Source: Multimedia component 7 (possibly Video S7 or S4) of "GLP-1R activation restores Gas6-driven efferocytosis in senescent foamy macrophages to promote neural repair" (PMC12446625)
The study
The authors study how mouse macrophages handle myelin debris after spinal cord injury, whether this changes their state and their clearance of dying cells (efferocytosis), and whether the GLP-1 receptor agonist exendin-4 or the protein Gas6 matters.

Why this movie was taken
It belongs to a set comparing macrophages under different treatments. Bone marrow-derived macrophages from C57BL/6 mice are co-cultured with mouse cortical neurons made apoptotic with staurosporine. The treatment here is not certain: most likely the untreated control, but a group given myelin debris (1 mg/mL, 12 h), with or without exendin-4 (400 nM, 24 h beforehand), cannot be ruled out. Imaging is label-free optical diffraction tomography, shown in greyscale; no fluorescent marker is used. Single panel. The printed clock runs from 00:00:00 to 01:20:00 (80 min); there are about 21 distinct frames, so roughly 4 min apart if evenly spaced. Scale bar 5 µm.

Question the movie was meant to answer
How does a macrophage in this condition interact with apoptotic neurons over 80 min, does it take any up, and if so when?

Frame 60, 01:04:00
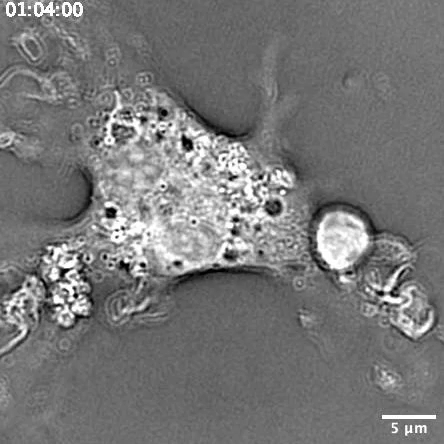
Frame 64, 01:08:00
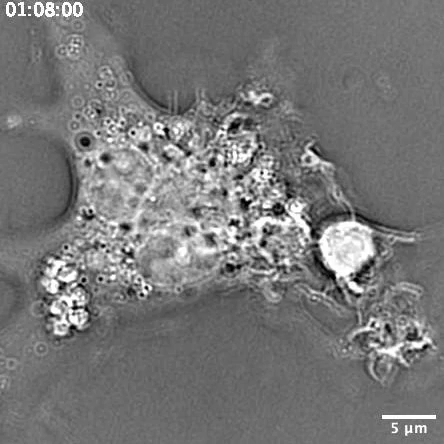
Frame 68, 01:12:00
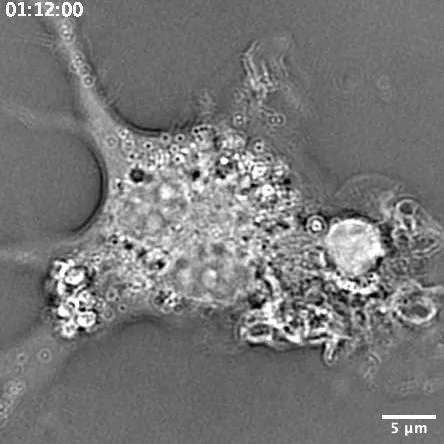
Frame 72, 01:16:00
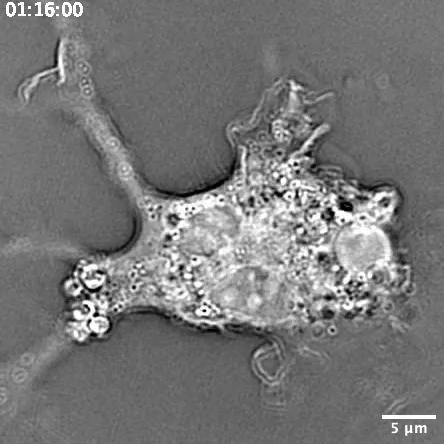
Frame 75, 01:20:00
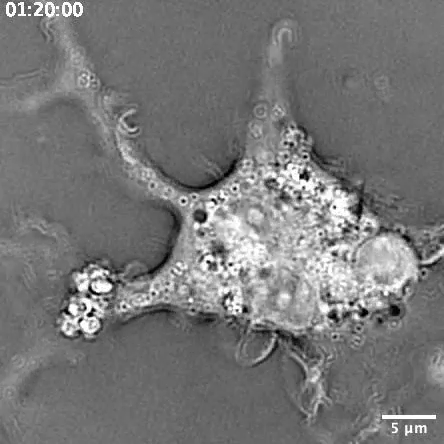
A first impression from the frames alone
The corpse loses refractive contrast at nearly constant width while still looking partly exposed. Seen: the corpse was very bright through 68 min, slightly greyer at 72 min and clearly grey and mottled at 76-80 min, while its width stayed near its starting value. Cytoplasm at 56 min did not dim it. Known: refractive index follows dry-mass density, so protein loss without collapse would lower contrast. Inference: possibilities are late membrane permeabilisation (secondary necrosis), water entry, early phagosomal processing, or extracellular digestion in an open, tightly apposed cup, as reported for macrophages facing large or adherent targets. If real, contents may change before visible sealing. A height change or display effect could mimic it.

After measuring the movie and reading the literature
A dying cell's core fades during uptake
In one filmed dead-cell remnant, the last three images show it turning from white to grey as a macrophage wraps it; it also looks wider than in mid-film, so dilution by water or a shift of the imaged plane could explain the change as well as loss of material.

What is missing comes first: no volume data, no second plane, no isolated corpse and no marker of permeability or sealing. The cause of the change cannot be tested here.

A macrophage approaches a dense, roughly 5 um remnant of an apoptotic neuron, touches it at about 24-28 min, pushes it about and wraps it near the end. Figure 2C of the source paper shows this very field as myelin debris plus PFT-beta, so the macrophage is from the rescued group, not an untreated control.

The fading is there, in one corpse and three of 21 distinct images. Its interior averages 231 +/- 7 grey levels from 28 to 68 min, then 205, 184 and 190. Clipping in the bright frames makes this a minimum. A near-saturated granule cluster holds its level, so rescaling is unlikely. But a rough nuclear reference also dims by 10-20 levels, so part of the fall is not specific to the corpse.

"Nearly constant width" is only true of the start and end. In between, the corpse measured smaller, and it widened from 24.8 to 28.5 px by one fit or 25.0 to 27.3 px by another. If it is spherical, volume rises by 30-50% as contrast falls to 0.70-0.74, so dilution by water would suffice and protein loss is not needed.

That argument has a weakness I must report. Between the opening and mid-movie, contrast rose and radius fell with no engulfment, and the same mass estimate was not conserved. The late change is largely that swing in reverse; at matched width, the end is only about 19% below the start. A shift of the displayed plane is therefore at least as likely as swelling. Against a purely optical account, the core stayed bright at 56 min without its halo, and one intracellular bright body in mmc6 held its brightness for 80 min. The two last images, though, have a brighter surround than any earlier one.

Whether the change preceded sealing cannot be told: the body has a crisp rim at 76 min and sits at the cell margin at 80 min. An open digestive cup, known from giant adipocytes, is unlikely for so small a target.

None of five movies opened shows a comparable uptake. The paper shows the grey endpoint in Fig. 2C but does not discuss it in the text I read, and Fig. S3I only counts cells. Corpse processing during efferocytosis is expected biology. The authors' 3D tomograms could settle it by integrating dry mass and volume over 0-80 min.

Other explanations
1. True protein loss or early digestion in a phagosome (about 13%). For: occurs at engulfment; clipping of the earlier frames leaves room for mass loss. Against: not needed once width is considered; 4-12 min is fast for bulk digestion (established knowledge).
2. Secondary necrosis unrelated to the macrophage (about 8%). For: staurosporine-treated corpse without rescue can permeabilise late. Against: the corpse was stable for 0-24 min and changed only around wrapping. No isolated corpse to test.
3. Extracellular digestion in an open cup (about 3%). Known for targets far too large to swallow; this body is about 5 um, and nothing here shows lysosome release.
4. Display rescaling alone (about 1%). Background moves by a few levels only and granules hold, although the granules are near saturation.
Being inside cytoplasm: does not by itself remove contrast in 1 of 1 body in mmc6, but that movie is differently scaled and the body may not be a neuron corpse. For 28-68 min the core did not depend on surround (rho 0.14, p 0.69), but surround at 76-80 min (136-144) lies outside that range.

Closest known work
PMC4878183 (opened in passages; the nearest paper I opened): macrophages digest dead adipocytes in sealed acidic extracellular compartments before uptake. Same: corpse processing before full internalisation is known. Different: giant target, fluorescent markers, no index fading. What is left as new is only a label-free view of one small neuron corpse fading during wrapping, with the cause unknown.
Abstracts only: PMC9184625, digestion of apoptotic cargo needs TRPM7 and periphagosomal calcium; PMC11024195, a probe separating engulfment from acidification; PMC11174527 and PMC3269420, holographic imaging of cell death and volume changes without a phagocyte; PMC8113554, diffraction tomography of crystal entry into a macrophage.
Searches 27-30, 32-34 and 39 showed no index time course of a corpse during uptake; they match titles and abstracts only, so this is weak evidence of absence.

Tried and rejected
Repeated frames: duplicates identified, 21 images kept. Global rescaling: unlikely. Surround brightness as sole cause: no dependence at 28-68 min, but late values out of range, so not excluded. Simple blur: fine detail in the core at 76-80 min (2.7) matches 28-52 min (2.6-3.0), which does not exclude a different sharp plane. Necessary loss of dry mass: not required after correcting for width, but the correction itself is unreliable because it is not conserved earlier. Scale-bar detection failed. Bright bodies in mmc9 and mmc10 were uninformative, moving or leaving the field.

